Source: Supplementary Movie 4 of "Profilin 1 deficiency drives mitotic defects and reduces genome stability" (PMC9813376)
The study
The authors ask what the small actin-binding protein Profilin 1 (gene PFN1) does in cell division. They compare unmodified cells with cells in which one or both PFN1 copies are knocked out, using fixed and live imaging.

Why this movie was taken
It is the wild-type member of a set of fluorescence movies that also covers PFN1+/- and PFN1-/- cells. The cells are human hTERT-RPE1 (non-transformed, immortalised retinal pigment epithelium), wild type for PFN1, unsynchronised, stably expressing H2B-mCherry (DNA, red) and EGFP-Tubulin (microtubules, green). Left panel: merge of red and green. Right panel: the same field, red only. Widefield-type live imager, 20x objective; stacks of 12 planes, 2.4 µm apart, every 2 min for about 19 h. How the planes were combined for display is not stated. The clock at top left reads hours:minutes:seconds and runs from 0 to about 19 h 06 min. No scale bar is visible in the frames supplied.

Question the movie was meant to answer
How do the chromosomes and microtubules of wild-type cells behave over time, including in any cells that divide, and what becomes of the daughter cells?

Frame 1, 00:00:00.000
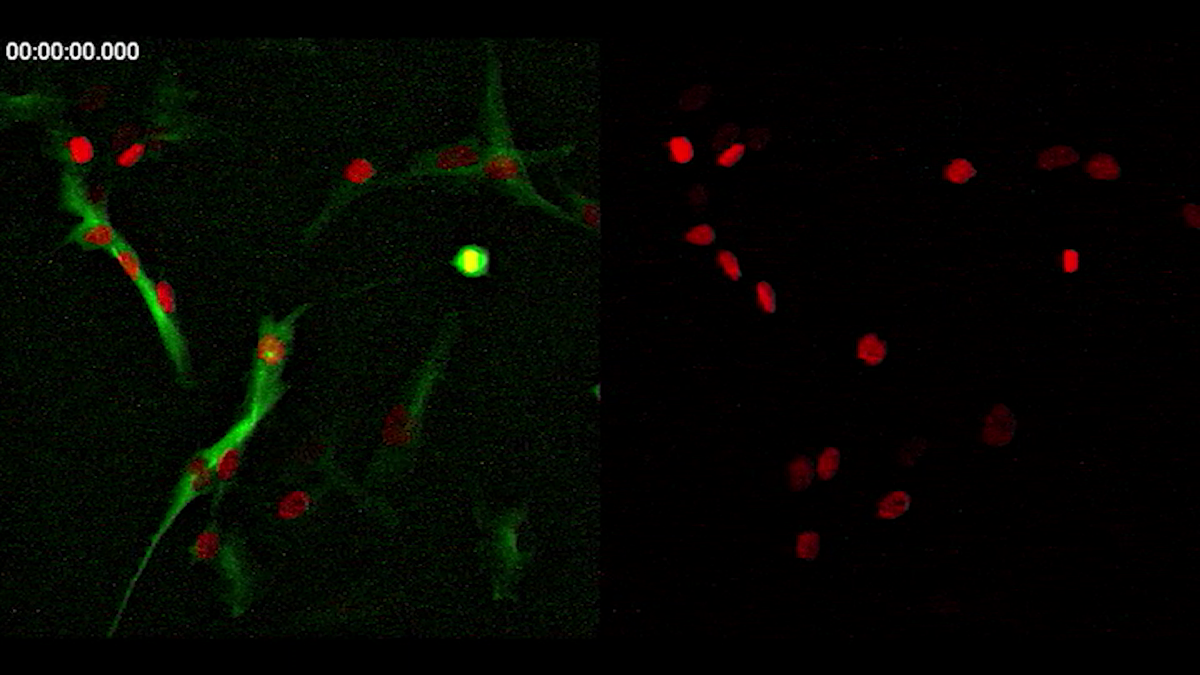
These are wild-type RPE1 cells, the baseline for asking what losing profilin 1 does to division. Profilin binds actin monomers and feeds them to formins, which build the filaments of the cortex and the cytokinetic ring. Actin itself is unlabelled here, so its contribution must be read indirectly, from cell rounding, cleavage, and how the daughters separate and respread. H2B-mCherry reports chromatin compaction and segregation, and EGFP-tubulin reports the microtubules that stretch out interphase cells and, in mitosis, rebuild into a spindle.

The population is unsynchronised, and most cells are in interphase: their nuclei are oval, and where tubulin is visible it fills long, tapered processes. Reporter levels vary between cells, so some nuclei seem to lack a cell body only because their tubulin is dim.

One cell is already in mitosis. It has rounded up, concentrating its tubulin into a compact, intense body, and its chromatin forms a short, dense bar, as expected of a metaphase plate seen edge-on. The spindle should therefore lie across the bar, and the chromosomes would separate along that axis. Another cell, still elongated, has a bright tubulin focus over its nucleus, probably a centrosome; it may be nearing mitosis, but one frame cannot establish that.

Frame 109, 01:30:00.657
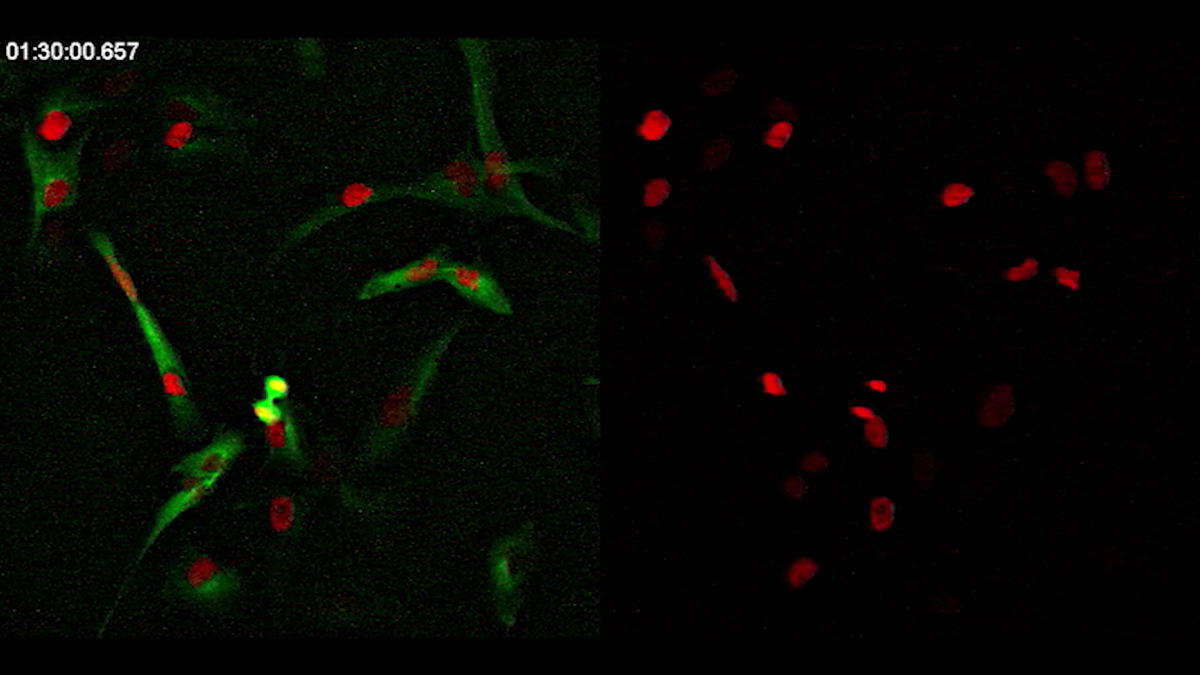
Three cells divide in succession here, each with symmetric separation and no obvious chromatin left between the masses at this resolution. The first plate split across its short axis almost at once: its chromatin is already in two masses by 00:02 to 00:04 and the furrow has narrowed to a tubulin-rich bridge by about 00:10. By 30 minutes its daughters had begun respreading, and they are now elongated and still lie end to end. A second cell rounded up with a plate by 30 minutes, had two chromatin masses and a cleaving body by 44, and had flattened by 74, its daughter nuclei dimming as chromatin decondensed.

The cell with the bright tubulin focus was indeed approaching mitosis. It kept that focus for about an hour, showed lobed, condensed chromatin at 60 minutes, formed a plate by 74, split it by 82, and is now cleaving. The slow step was therefore entry; exit was quick, as expected when APC/C triggers cohesin cleavage and mitotic kinase activity falls. Furrowing and respreading imply working actin machinery, probably including profilin-fed formins, but neither is imaged.

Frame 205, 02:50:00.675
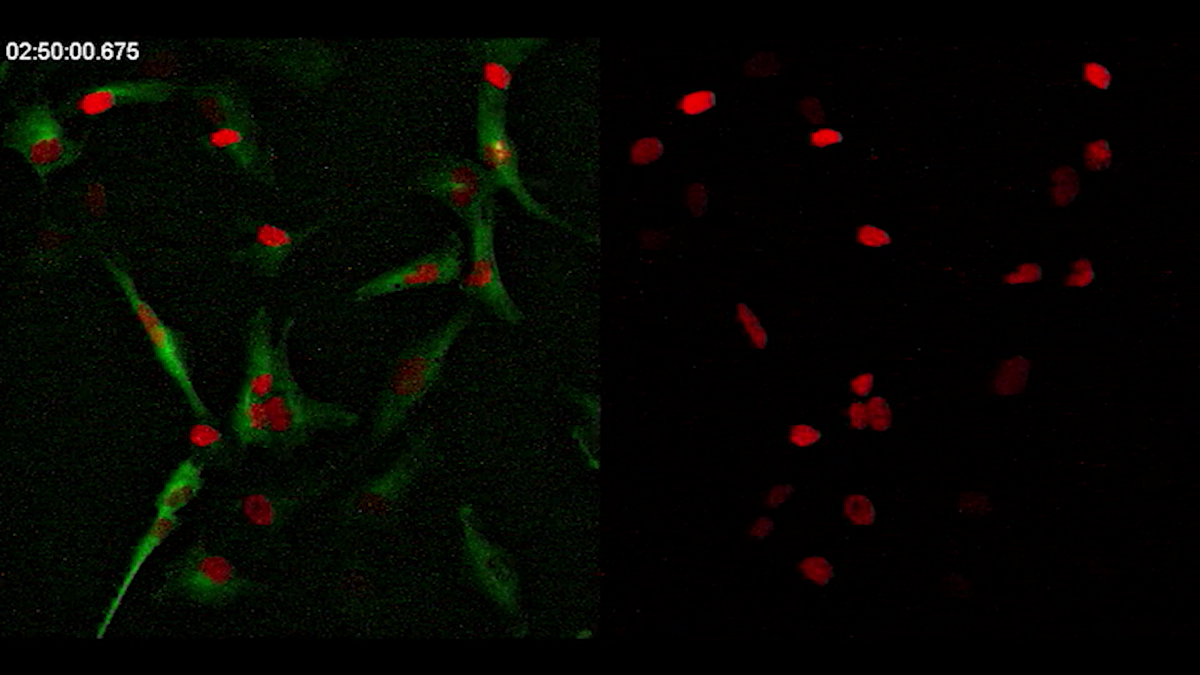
The third division moves from cleavage into G1. Within about 12 minutes the daughters' compact, intense tubulin began to spread into elongated bodies, and by 26 minutes the rounded form was gone. As mitotic kinase activity falls, spindle microtubules are presumably replaced by an interphase array while adhesions rebuild. Over the next hour the daughter nuclei fill out and the cell cluster extends broad processes. A neighbour's nucleus lies against one daughter, so the three nuclei do not indicate a failed division, though the boundaries between these cells are unresolved.

The sisters of the first division separate: one sends out a new process and turns away by 52 minutes, opening a gap about two hours after their chromatin split. The sisters of the second division remain in contact. Abscission itself is not resolved.

No further cell is seen rounding up. However, a spread cell in the upper group now has a bright tubulin focus at its nucleus, resembling the focus that preceded the third division, so it may be next.

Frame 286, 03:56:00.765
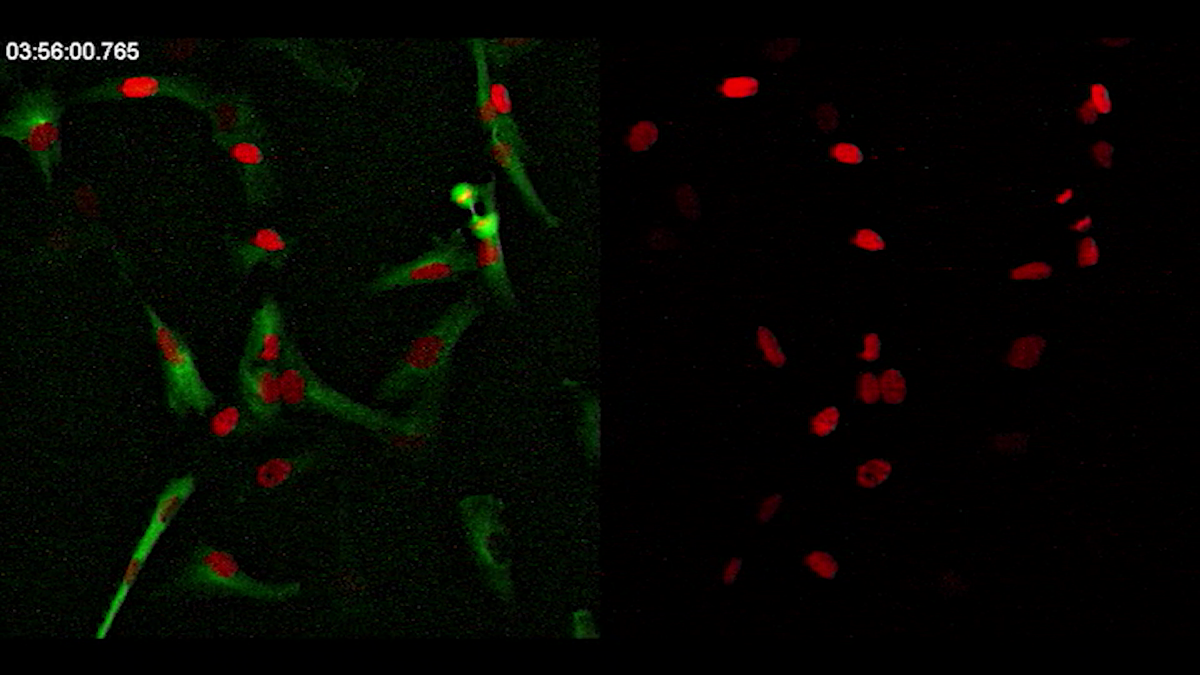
The predicted cell did divide, followed about half an hour later by the neighbour just below it. The first went from a spread cell with a bright tubulin focus to a round cell with a plate within 12 minutes. It still held the plate at 03:12, but by 03:22 its chromatin had split and a furrow had left a tubulin-rich bridge, probably compacted central-spindle microtubules. Its daughters have since respread along the former cell's long axis, their nuclei dimming as chromatin decondenses.

The neighbour, whose notched nucleus already held a faint tubulin focus, retracted and condensed its chromatin by 03:12, formed a plate by 03:34 and separated it by 03:46. Its daughters are now round and joined by a thin strand, probably the intercellular bridge, so cleavage has outpaced respreading. Chromatin appears evenly split in both divisions, with no obvious laggards.

In the pair still in contact, the two nuclei have moved further apart as the cells elongate, though abscission remains unresolved.

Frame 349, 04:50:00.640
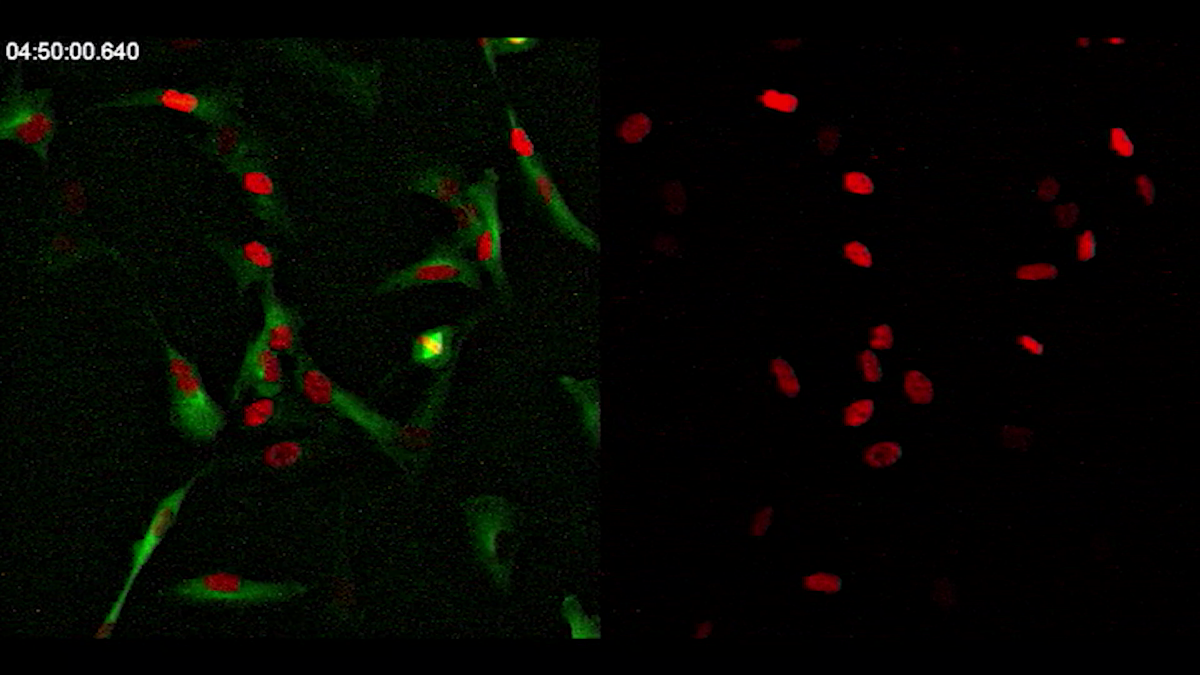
The most recent daughters return to interphase while a spread cell below them builds a metaphase spindle. The daughters lose their compact, intense tubulin over about 20 minutes, and their nuclei enlarge and dim as chromatin decondenses. The strand joining them is no longer distinct by about 04:45, but this could reflect thinning rather than abscission. The sisters from the division before it move apart: a bright-nucleated neighbour slides between them, and the upper one leaves past the upper edge by about 04:50.

The new mitotic cell shows small tubulin foci and mottled chromatin at 04:22, then irregular, condensed chromosomes within bright microtubules by 04:32. That suggests nuclear envelope breakdown between those times, followed by chromosome capture and alignment. The body rounds, and by 04:50 a plate sits between two tubulin-rich half-spindles. Its visible entry is much faster than the hour-long focus stage of the third division. Another cell, cut off by the upper edge, gathers bright tubulin around condensed chromatin from about 04:42 and is probably mitotic.

In the central cluster, the neighbour's nucleus moves away along its own long process, supporting the earlier view that those three nuclei were not a failed division.

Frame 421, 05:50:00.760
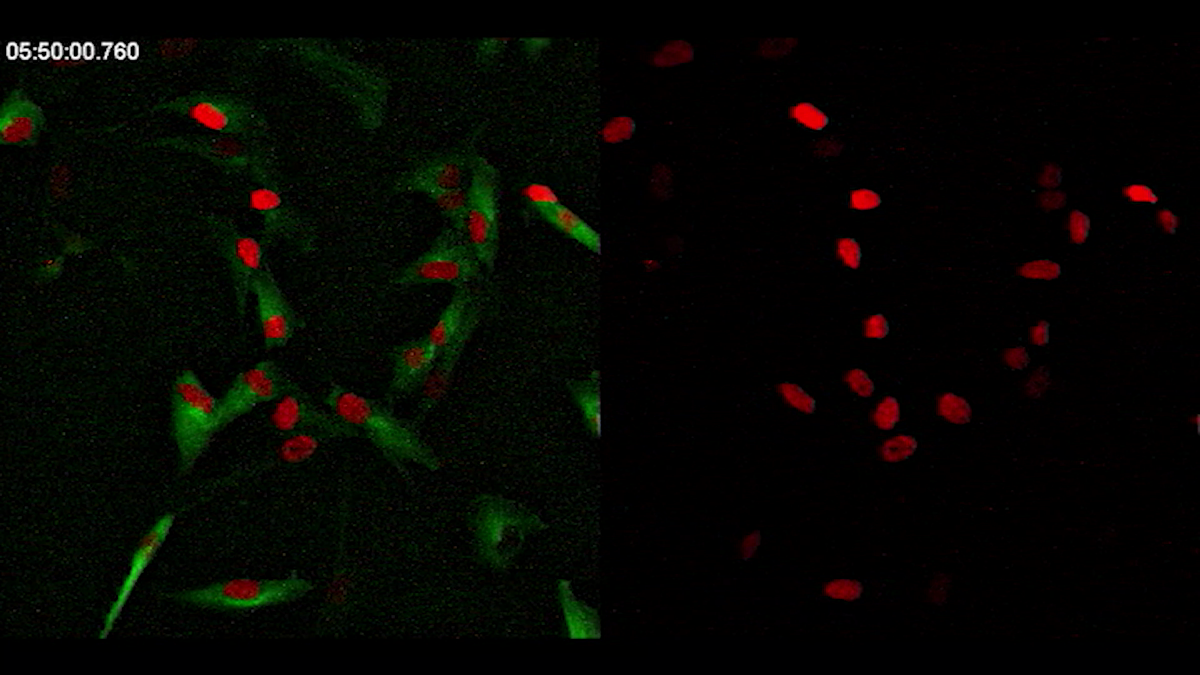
Three cells go through anaphase and return toward interphase within the hour. In the spread cell that had formed a plate, chromatin is two parallel masses at 05:00, separating across the former plate with no obvious laggards. By 05:10 the furrow has narrowed the midzone to a tubulin-rich bridge, probably bundled central-spindle microtubules, and by 05:30 the daughters are elongating. Their nuclei dim as chromatin decondenses, the lower one first, though orientation or focus could contribute to that difference. Cleavage is again fast and respreading slower; abscission is unresolved.

A weakly labelled cell at the left also divides. It rounds and condenses its chromatin by 05:10, splits it by about 05:30, and by 05:35 has two masses joined by a tubulin-rich bridge, before both fade and spread. The cell cut off by the upper edge splits its chromatin and bright tubulin into two bodies by 05:12, which then draw apart and flatten.

In the central cluster, the two sisters of the 01:22 division pull apart, the lower reaching toward the cell at its left. Their link thins by 05:30 and a clear gap follows by 05:45, so they part a little over four hours after anaphase.

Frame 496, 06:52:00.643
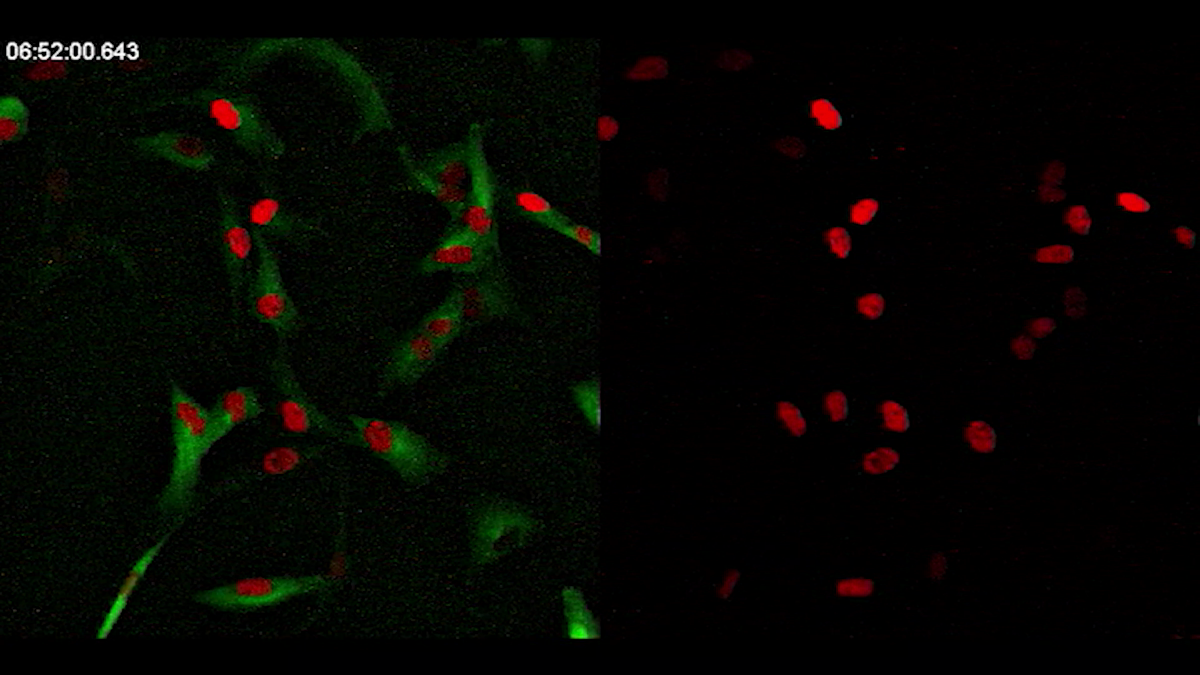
No cell visibly enters mitosis in this hour: none rounds up and no plate forms. The population is migrating and remodelling in interphase, and with so few cells a pause like this is expected from chance timing.

The two daughters from the 05:00 anaphase settle further into G1. Their nuclei, unequal in brightness at first, now match more closely, supporting slightly offset decondensation or focus rather than unequal segregation. The tubulin-rich link from their furrow is still visible between them at 06:15, after which they lie within one tubulin outline with no resolved boundary; they are probably adjoining sisters, though furrow regression cannot be excluded. The sisters of the 03:44 split behave similarly, their nuclei coming to touch from about 06:00. A weakly labelled neighbour's nucleus moves past the 05:00 pair, overlapping the upper one around 06:22 and emerging on the far side, so crowded nuclei here partly reflect cells crossing.

Elsewhere, a dim cell at the top draws away from its bright neighbour, and a central cell extends a process toward the chain above while its left neighbour recedes. Such protrusion and retraction probably depend on actin turnover, which profilin would support, with microtubules filling the new extensions.

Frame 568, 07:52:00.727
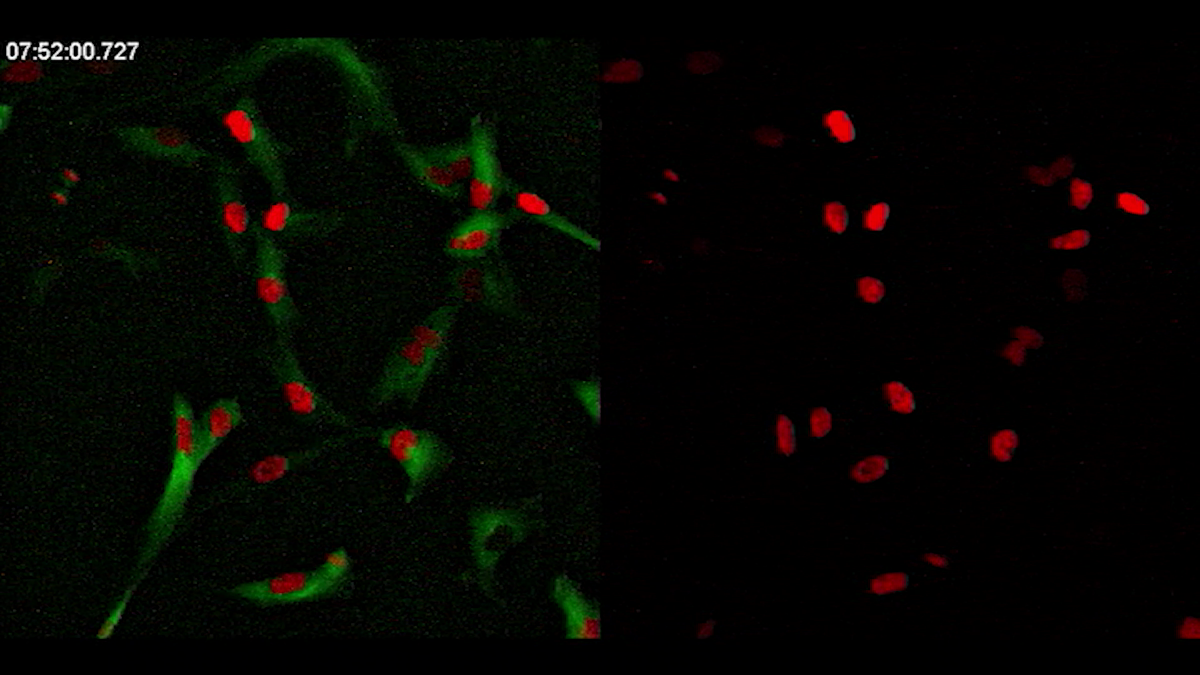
Mitosis resumes, so the earlier pause was only a gap in a small, unsynchronised population. A weakly labelled cell at the upper left condenses its faint chromatin by about 07:16, concentrating the same histone into a brighter signal. It aligns the chromosomes into a small plate by about 07:22, holds it for some 20 minutes, and splits it at 07:44 into two evenly sized masses that are well apart by 07:52. That hold probably reflects the spindle checkpoint waiting for kinetochore attachment before APC/C releases cohesion. Cytokinesis can hardly be judged from its dim tubulin.

At the end of the long lower cell, a dim neighbour retracts its thin process, becomes compact and tubulin-rich, and narrows its chromatin to a bar by about 07:28 that it keeps to 07:52. It is probably in metaphase, though a nucleus seen edge-on could look similar.

The nuclei from the 05:00 anaphase move together until they touch or overlap inside one tubulin outline. Touching nuclei alone do not show a shared cytoplasm: the sisters of the 03:44 split also keep their nuclei pressed together. A regressed furrow or tightly adjoining sisters both remain possible.

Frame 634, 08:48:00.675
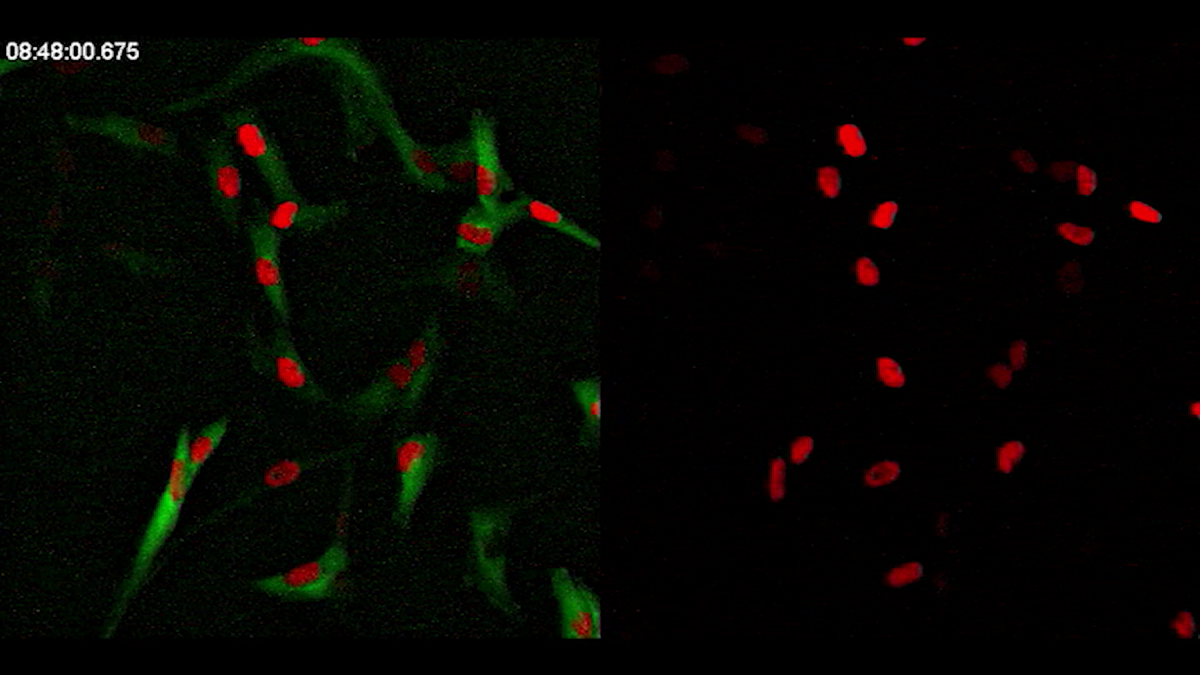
Both mitoses under way at 07:52 now run into G1. The narrow chromatin bar beside the long lower cell was indeed a metaphase plate: at 07:54 it splits into two small masses, with no obvious laggards. These move apart and fade by 08:30 as the compacted histone spreads through decondensing chromatin. The compact tubulin disperses over the same period, and one daughter nucleus moves away into a thin new process while the other stays near the long cell, suggesting that the daughters are parting.

The upper-left daughters also decondense, mostly by 08:10, and then drift apart. That favours completed cleavage, but their tubulin is too dim to show a furrow or bridge.

The sisters of the 03:44 split, whose nuclei had touched for about two hours, separate to a clear gap by 08:30, one moving off toward the broad cell at the top. Prolonged contact between sister nuclei can therefore precede parting here. The nuclei from the 05:00 anaphase ease apart to a narrow gap, still inside one tubulin outline as it extends a curved process; adjoining sisters are the simpler reading. No further cell visibly enters mitosis; elsewhere, the forked pair at lower left draws together side by side.

